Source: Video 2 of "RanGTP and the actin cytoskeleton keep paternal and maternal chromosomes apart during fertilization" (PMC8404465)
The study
The authors set up live imaging of mouse eggs cultured with sperm, to follow the chromosomes from the mother and from the father during fertilization and maternal meiosis II, and to ask what controls where they are.

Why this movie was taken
It is part of the basic description of untreated fertilization, without inhibitors. Eggs from B6D2F1 females were injected with mRNA for mCherry-MBD-NLS, which binds DNA directly and labels maternal and paternal chromosomes alike. The zona pellucida, the layer surrounding the egg, was softened with glutathione and sperm were added. Single panel: the chromosome signal, a maximum-intensity Z projection, appears to be the cyan overlaid on a grey transmitted-light image. The printed clock is relative to anaphase onset (0 min) and runs from -12 to 180 min. The caption gives 3 min per frame, but 78 frames over that span fit about 2.5 min. No scale bar; the authors' model uses an egg radius of 36.6 µm.

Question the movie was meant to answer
Where are the maternal and paternal chromosomes in the egg, and how do their positions change over time?

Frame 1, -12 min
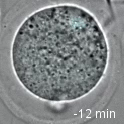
This is a mouse egg, a very large cell with no nucleus at this stage, enclosed by the softened zona visible as a faint ring around it. A mature egg waits in metaphase of meiosis II, its chromosomes aligned on a spindle held beneath the actin-rich cortex. From other work, sperm fusion delivers PLCζ, which triggers calcium oscillations; these activate APC/C, destroying cyclin B and securin and so releasing the arrest. Sister chromatids then separate, one set leaving in the second polar body, while the sperm's protamine-packed DNA decondenses. The egg must discard half the maternal chromatids without losing the paternal genome, so the position of each set matters, and that is what the movie follows.

Twelve minutes before anaphase, the egg is round, with no bulge or furrow. MBD marks one compact patch about 12 µm across, almost certainly the maternal chromosomes on their spindle. It lies roughly 10 µm inside the outline, though projection hides its depth, so it may sit closer to the cortex above or below. No second DNA mass is distinguishable: sperm may not have fused, or its compact DNA may have bound too little probe. The refractile body outside the opposite side carries no clear MBD signal; it could be a first polar body remnant or a sperm head.

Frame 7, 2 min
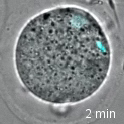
The egg now shows its paternal genome: sperm DNA just under the cortex has become accessible to the MBD probe. A faint signal appears about 7 min before anaphase, starts at one end and spreads along a body that by 2 min is bright, elongated and roughly 11 µm long, near the size of a mouse sperm head. The probe is made in the egg, so this sperm has fused. Gradual labelling at a nearly fixed site suggests progressive exposure of packed DNA, probably as egg glutathione reduces protamine disulfides and histones start replacing protamines. Fusion was therefore probably earlier than the first signal.

The maternal patch stays round, becoming smoother and somewhat brighter. Although the clock has passed anaphase onset, no separation is visible; the spindle may lie partly along the viewing axis. In projection the genomes are about 26 µm apart, so the paternal DNA starts away from the spindle. The refractile body opposite is now a less likely candidate for the fertilizing sperm.

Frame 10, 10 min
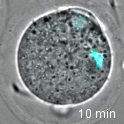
The egg is decondensing the paternal genome while its cortex reshapes over the maternal chromosomes. The MBD-labelled paternal DNA lengthens from about 11 to 17 µm, mostly by 7 min, then widens and bends. It is now larger than a sperm head, so real swelling of the chromatin, not just better probe access, must contribute, consistent with protamine loss.

This DNA also travels roughly 9 µm relative to the egg, both inward from the cortex and away from the maternal patch, widening their projected separation to about 31 µm. At about 1 µm/min, directed this way, the movement is probably transport by cytoplasmic flow or actin rather than diffusion, though uneven swelling could shift its centre. In other activated mouse eggs, cytoplasm streams away from the cortex over the spindle toward the egg centre [PMC8448345], a direction that would suit it.

Above the maternal chromosomes, the cortex rises into a shallow, granule-free bulge. In other work, chromosome-derived Ran-GTP drives local actin assembly, and anaphase contractility helps shape such protrusions before polar body extrusion. The maternal patch stays single, so chromatid separation remains unresolved in this projection.

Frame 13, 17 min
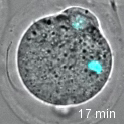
The egg is shaping a protrusion over its maternal chromosomes while the paternal genome is carried further away. The shallow bulge becomes a dome about 25 µm wide, mainly because the cortex on both flanks draws inward and turns concave. That fits anaphase contractility, probably actomyosin squeezing around an actin-rich cap that excludes granules. No furrow crosses beneath the dome, so nothing has been pinched off yet.

At its base, the maternal MBD patch breaks into brighter clumps, most clearly on the side facing the egg interior, with a dimmer portion toward the cortex. This could be the first hint of sister chromatids separating on a tilted spindle, but two distinct sets are still not resolved in projection.

The paternal DNA shifts another 5-6 µm, mostly parallel to the cortex, slowing toward the end. The projected separation reaches about 35 µm, again favouring flow or actin transport. Its swelling peaks at about 12 min, when its projected area is largest; by 17 min the bent strip has shortened to about 14 µm and that area has fallen by about a tenth. Turning could explain so small a loss, but decondensation has at least paused. A second sperm moves outside the egg, yet no additional paternal DNA appears.

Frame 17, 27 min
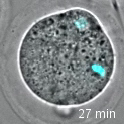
The egg relaxes the protrusion over its maternal chromosomes instead of pinching it off. Granules spread into the once-clear dome by about 22 min while its flanks are still notched. The flanks then open over the next 5 min and the dome loses about a third of its height, leaving a broad shoulder. That order suggests the granule-excluding actin cap loosens before contractility eases. In other work, mouse eggs in anaphase II raise two protrusions, one over each chromatid set, and one collapses as the spindle rotates [PMC8448345]. That may be happening here, or the polar body may be forming above or below this focal plane. The still single, clumpy maternal patch would fit a spindle seen nearly end-on, with the chromatid sets overlapping.

The paternal DNA slows to about 0.2 µm/min, ending about 37-38 µm from the maternal patch in projection, so rapid transport has ended. It narrows from about 8 to 6 µm with little change in length, and its projected area continues the decline that began after 12 min. This could be the transient recondensation known in mouse sperm chromatin during meiosis II, though turning is possible.

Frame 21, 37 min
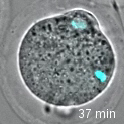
The egg tightens the cortex around the protrusion over its maternal chromosomes again, so the loosening I described at 27 min was temporary. The dome does not rise; instead, from about 32 min its flanks are drawn in, most clearly the one nearer the paternal DNA, and a curved boundary appears inside the bulge there, clearer by 35-37 min. This is probably renewed actomyosin contractility, perhaps an early furrow, with the inner boundary marking an overlapping cell edge. No furrow crosses the base, so cytokinesis is not shown to be complete.

The maternal patch widens parallel to the cortex, from about 10 to 12 µm, and flattens, with its brightest clump at one end. That fits a rotating spindle or separating chromatid sets partly unmasked, though two sets remain unresolved.

The paternal DNA drifts steadily along the cortex at about 0.4-0.5 µm/min, putting it roughly 42-43 µm from the maternal patch in projection. Surface marks on the egg keep their place, so the DNA is moving beneath the cortex rather than the egg turning. It also shortens from about 12 to 10 µm, supporting recondensation, although tilting could contribute.

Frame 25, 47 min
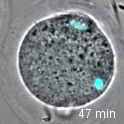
The egg lowers its protrusion again without losing it, so extrusion is not yet under way, at least in this focal plane. The granule-filled dome keeps its shape until 42 min. By 45 min it has sunk by about a third, to a shallow shoulder roughly 2-2.5 µm high, and the notched flank has nearly opened. Cortical contractility may have eased before any neck closed. The change is small and takes a single 2-3 min interval, though, and the cell edge softens slightly by 47 min, so the protrusion turning out of this plane is as likely; a furrow could persist there.

Meanwhile the maternal MBD patch thins into an oblique, clumpy bar about 13 µm long and roughly 4-5 µm wide. This may be a chromatid plate turning edge-on, or two sets spreading toward its ends; there is still no clear gap.

The paternal DNA continues along the cortex at about 0.5 µm/min, bringing the projected separation to about 47 µm. It turns and becomes a blunt oval of about 9 by 7 µm without net swelling, so it remains compact, with no pronucleus yet evident.

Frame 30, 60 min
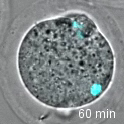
The egg now shows two maternal chromatid sets, which fits completed sister separation. The oblique MBD bar bends and thins in the middle by 57 min, and by 60 min a gap divides a brighter set near the protrusion from a dimmer one deeper in the egg, their centres about 8 µm apart. An hour after anaphase onset, this is probably the spindle rotating an existing separation into view, rather than the separation itself; lingering chromosome arms or midzone could have bridged the gap earlier.

Meanwhile the dome regains its height by 52 min, so the lowering at 47 min was brief. Both flanks are notched by 60 min, its outer edge blurs, and a dark curved edge lies beside the deeper set; together these suggest a polar body forming partly out of focus and overlapping the egg. Neither full closure nor which set it will take is clear.

The paternal DNA creeps another 4 µm along the cortex and rounds to about 9 µm, remaining far from both maternal sets. Above it the cortex now bows outward by about 1 µm. This is probably a shallow fertilization cone, the cap that sperm chromatin induces in the overlying cortex much as the maternal chromosomes do [PMC2746308].

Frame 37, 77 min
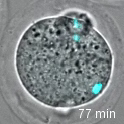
The egg is drawing its two maternal chromatid sets apart along an axis that now points inward from the cortex. Between 60 and 77 min their projected spacing grows from about 8 to 10-11 µm and the gap clears of MBD signal. Midzone elongation, or a spindle still rotating into view, could both do this. The deeper set brightens and tightens to about 4-5 µm while the outer one stretches toward the cortex; this probably reflects changed orientation more than unequal DNA.

Over the outer set, the dome steepens after about 67 min, its flank notches sharpen, and a fine boundary crosses its base. A dark rim also curves around this set, so the outer set is probably entering an overlapping second polar body while the deeper one stays in the egg. Complete closure is not shown.

The paternal DNA reaches its greatest distance at about 70 min, roughly 53 µm from the outer set, then reverses and slips about 3 µm back along the cortex by 77 min. It narrows to about 9 by 6 µm and presses closer to the cortex, which still bows out over it by about 1.3 µm. The persisting cone suggests local actin is holding the DNA near the surface, though no actin is labelled here.

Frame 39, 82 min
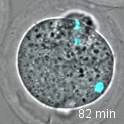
The egg keeps moving its two maternal chromatid sets apart. Their projected spacing grows from about 10-11 to 12 µm, mostly because the deeper set moves about 2 µm inward while the outer one stays near the cortex. The spindle axis already pointed inward at 77 min, so this suggests midzone elongation or a pull on the deeper set, though further tilting could contribute.

Around the outer set, the dark rim largely fades and granules refill the neighbouring cytoplasm. The fine boundary beneath the dome persists and now runs almost continuously with the egg's outline, as expected if a membrane partition is forming. The outer set still projects mainly on the egg side of that line, so my placing it in the polar body is uncertain: it could lie in an overlapping part, or remain in the egg.

The paternal DNA stays far away against the cortex but slips another 2 µm back along it, continuing the reversal. Its outline becomes slightly rounder, about 8 by 6-7 µm, without growing, so this is more likely turning than re-expansion; no pronucleus is evident.

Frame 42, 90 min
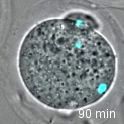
The egg is separating its two maternal chromatid sets further, and both now move. After almost no change until 85 min, their projected spacing rises from about 12 to 17 µm by 90 min. Relative to the egg, each shifts roughly 2 µm, one outward and one inward. That near-symmetry argues against a pull on the deeper set alone, which I suggested at 82 min, and favours midzone elongation, although a spindle still tilting into the viewing plane would look similar.

Both sets tighten into compact clumps 4-5 µm across, so neither shows nuclear swelling yet. The outer one draws up to straddle the partition line beneath the dome, making its passage into the second polar body more likely. That line becomes harder to follow around this set, so closure is still unproven.

The paternal DNA changes little in size and presses about 1 µm nearer the cortex, still some 37 µm from the deeper set; no pronucleus is evident.

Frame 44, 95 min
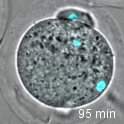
The egg has now placed one maternal chromatid set in its second polar body. By 92 min the outer set has moved almost entirely above the partition line, and by 95 min it lies clear of it, flattened along the base of the polar body. The partition follows the egg's curve beneath this set, so cytokinesis looks nearly finished. A thin bridge around the midbody could still connect the cells, since the line is faint there.

The maternal sets spread from about 17 to 20 µm apart by 92 min, then hold. This time only the outer set moves, roughly 3 µm outward, while the deeper one stays put. The near-symmetry I noted at 90 min therefore does not last; besides midzone elongation, cortical constriction probably carries the outer set as the polar body rises and slides about 2 µm sideways.

The retained set is marginally larger, too little to call nuclear swelling. The paternal DNA stays compact beneath the distant cortex, away from the extrusion site.

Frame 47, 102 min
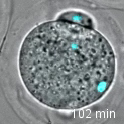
The egg is sealing off its second polar body. The partition was faint beneath the outer maternal set at 95 min; by 102 min it runs as an almost unbroken dark boundary along the polar body's base, bowing with the egg's curve. Cytokinesis has probably finished or nearly so, although a fine midbody bridge could go undetected.

The maternal sets end about 21 µm apart, scarcely more than before, so rapid separation is over. The retained set instead slides about 3 µm sideways, mostly by 100 min, as if the spindle remnant pivots or cytoplasm carries it. Between this set and the partition, a granule-poor zone crossed by a dark bar becomes clearer and persists. This may be leftover midzone still excluding organelles, but without a microtubule marker that is a guess.

The retained set now looks slightly smaller, so the marginal enlargement I noted at 95 min was not the start of swelling. The paternal DNA remains compact and nearly stationary beneath the distant cortex; neither genome yet shows a pronucleus.

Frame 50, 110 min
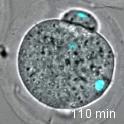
The egg is probably starting to turn its retained maternal chromatids into an interphase nucleus. This set dims steadily from 105 min while spreading from about 5 to 6 µm, as expected if the same DNA decondenses. Falling Cdk1 activity after meiotic exit would permit this, although no nuclear outline is visible and drift out of the imaged depth could also dim it. Photobleaching alone is unlikely, since the other two MBD-labelled masses stay bright.

The polar body's set stays bright and stretches into a strip near the outer membrane. The polar body itself becomes taller and slides about 4 µm along the egg, so it, not the midzone, probably carries this set outward, raising the maternal separation from about 21 to 25 µm. Beneath it, the dark bar vanishes by 107 min and granules refill the deeper pale zone, consistent with my guess of a midzone remnant now dispersing.

The paternal DNA rounds slightly and moves about 1 µm inward, possibly the start of re-expansion, but the change is small.

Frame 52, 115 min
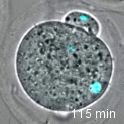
Both genomes in the egg now seem to be loosening their chromatin. The retained maternal set stays faint and spreads from about 6 to 7 µm in its longer dimension, and its MBD signal breaks into a patchy mesh around darker spots. That supports the decondensation I proposed at 110 min and fits early pronucleus assembly, but no nuclear outline confirms an envelope.

The paternal DNA broadens over both intervals from about 7 by 8 to nearly 9 µm across, so the re-expansion I suspected is more convincing. It also moves another 1 µm or so inward, leaving a wider gap to the cortex. It remains bright, so the two genomes are not loosening to the same extent.

The polar body slides about 3 µm further toward the paternal side, carrying its still compact chromatids. A bright cleft opens along part of the partition, first faintly at 112 min, probably as the two membranes part. This supports nearly complete cytokinesis, though a dark strand beside the cleft could be a remaining contact.

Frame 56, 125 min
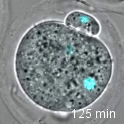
The egg is now carrying its paternal genome inward while both sets of chromatin continue to expand. The paternal DNA travels about 5 µm, almost straight from the cortex toward the egg centre, fastest after 122 min at nearly 1 µm/min. As it leaves, the low outward bow of the cortex above it, still about 0.5-1 µm high at 115-122 min, flattens away by 125 min. That coincidence fits other mouse zygotes, where the flattening fertilization cone and actin nucleated by Formin-2 and Spire launch the male pronucleus, and microtubules with dynein then move it slowly [PMC7864974]. Neither filament is labelled here, so cause is inferred. The retained maternal set barely moves, so their projected separation falls from about 35 to 30 µm almost entirely by paternal movement.

The paternal DNA grows from about 8-9 to 10 µm and stays bright. The maternal set lengthens to about 8 µm, and its MBD mesh keeps dark, rounded gaps, perhaps nucleolar precursors or residual spaces between chromosomes. Early pronucleus assembly fits, but neither set shows a clear envelope.

The cleft beneath the polar body lengthens along its base, further supporting membrane separation. The polar body's chromatids change from a strip into a broader, rougher clump, by loosening or turning.

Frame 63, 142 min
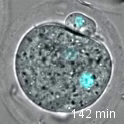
The egg is turning both genomes into pronuclei and bringing them together. The retained maternal set, an irregular 6 by 8 µm mesh at 125 min, becomes a nearly circular body about 9 µm across, with MBD signal outlining a rim from about 137 min and a bright spot inside by 140 min. That favours a nuclear envelope enclosing the chromatin and importing protein; the spot could be DNA around a nucleolar precursor. The paternal mass swells to about 11 by 12 µm and turns mottled as its chromatin disperses.

The paternal DNA moves about 4 µm further inward, well below its earlier peak speed, and the maternal set now contributes about 2 µm, so their projected separation falls from 30 to 23 µm. Mutual approach fits microtubule or actin transport, neither visible here.

The polar body's chromatids also round into a looser mesh, favouring loosening over turning. The polar body shrinks in outline, small fragments appear at its flank, and a dark slit replaces the bright cleft; this is probably continued detachment, though focus affects that contrast.

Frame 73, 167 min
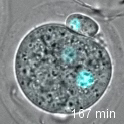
The egg is now mainly enlarging its two pronuclei, with little further approach. The retained maternal set stays rounded and grows from about 9 to 11-12 µm, roughly doubling its volume if spherical, while the paternal one grows to about 13 µm. The maternal pronucleus also brightens, mostly from 147 min: its total MBD signal about doubles, while the paternal rises by only about a fifth. As the probe carries a nuclear localization signal, this fits import through a newly sealed envelope, with chromatin spreading as it decondenses; better access to DNA could add to it. MBD-poor dark spots appear in both, including a distinct one near the maternal centre by 162 min; these are probably nucleolar precursor bodies, which exclude most DNA. The maternal bright spot is gone by 147 min, so it was not the lasting structure I suggested.

Each pronucleus shifts only 1-2 µm in 25 min, and their projected separation falls just from 23 to about 22 µm. Growth narrows the gap between them more than transport does.

The polar body's chromatids drift about 3 µm to one side of it as loose mesh. The slit beneath it thins, so slit width is not a dependable sign of continued detachment.

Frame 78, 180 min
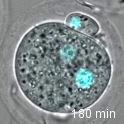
The egg keeps enlarging both pronuclei but does not bring them closer. The maternal one grows slightly, to about 12 µm, and the paternal one to about 14-15 µm, as expected from continued nuclear import and chromatin dispersal. In other work, the male pronucleus of the mouse usually becomes the larger. The maternal dark spot, about 3 µm across, persists and by 180 min is round with an MBD-labelled rim, strengthening the nucleolar precursor reading: chromatin commonly wraps these bodies. Smaller dark gaps remain scattered through the paternal chromatin.

The pronuclei stay about 22-23 µm apart in projection, so growth no longer narrows the gap as I described at 167 min. Both remain off-centre, the paternal one further out; centring and meeting lie beyond this movie.

Overall, the paternal DNA first moved away from the maternal spindle and stayed distant throughout polar body extrusion, then came inward only after one maternal set had left. That order would help avoid discarding the paternal genome, though this movie alone cannot show what enforces it.

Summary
The fertilized egg must discard half its maternal chromatids, keep the paternal genome and turn both retained sets into pronuclei. Sperm DNA becomes visible under the cortex from about -7 min, so fusion came earlier. It swells until about 12 min, then becomes steadily more compact until about 45 min. It travels away from the maternal chromosomes, quickly until about 17 min and then slowly along the cortex until about 70 min, before slipping about 5 µm back by 95 min. A low swelling of the cortex, probably a fertilization cone, stands over it from about 50 to 120 min. Above the maternal chromosomes, the cortex raises a larger protrusion that partly relaxes and re-forms, probably through actomyosin. Two maternal sets are resolved at 60 min, although sisters had probably separated earlier behind the projection. By 95 min one set lies in the second polar body, whose partition looks nearly complete by 102 min. From 105-115 min chromatin loosens in both retained genomes, as expected once Cdk1 activity falls. The paternal DNA moves inward, fastest at 122-125 min as the swelling above it flattens; the maternal set joins in slightly by 142 min. Both enlarge into pronuclei, about 12 µm (maternal) and 14 µm (paternal) across at 180 min.

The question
The maternal chromosomes stay beneath the cortex where the polar body forms (-12 and 37 min), then divide along an inward axis: one set is extruded and the other remains deeper in the egg (82 and 115 min). The paternal DNA starts about 26 µm from them, retreats to about 53 µm from the outer set by 70 min, and stays near the distant cortex through extrusion. It then moves inward, and the pronuclei end 22-23 µm apart, still off-centre and not touching (180 min). Surface landmarks show that the egg does not turn in the image plane, so the paternal DNA really moves within it. The movie answers clearly for the sequence of positions in this egg, but only partly for true distances, early maternal separation and depth, because it is a projection. It does not show what drives the movements.

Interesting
1. The protrusion over the maternal chromosomes relaxes before lasting extrusion: it loses about a third of its height between 17 and 27 min and dips again, briefly, at 45-47 min without disappearing. Mouse eggs in anaphase II raise two protrusions, one of which collapses as the spindle rotates [PMC8448345]; the first relaxation may be that, while the second could be the protrusion leaving the focal plane. I am fairly sure of the first shape change, less so of the second or of the cause. Imaging F-actin, active RhoA and the spindle in 3D would test it.

2. Sister sets reach different sizes: the polar body's chromatin loosens to only about 8-9 µm, while the egg's becomes a 12 µm pronucleus. Limited cytoplasm or nuclear import may restrict it. The size difference is fairly certain, the cause a guess. Import and envelope markers, and polar bodies of altered size, would test it.

3. The retained maternal set dims from 105 min as it spreads, then its total MBD signal recovers, mostly from 147 min, and roughly matches that of its extruded sister by the end, although spread over a larger area. A lasting loss of DNA from view is therefore unlikely; probe may be displaced as chromatin decondenses, then reimported once an envelope seals. The paternal DNA stays brighter throughout, and higher sperm DNA methylation might contribute. I am fairly confident of the dip and recovery, which saturation and compression blur in size, but not of the cause. Summed 3D intensities with a histone label and an import marker, plus methylcytosine staining, would separate these.

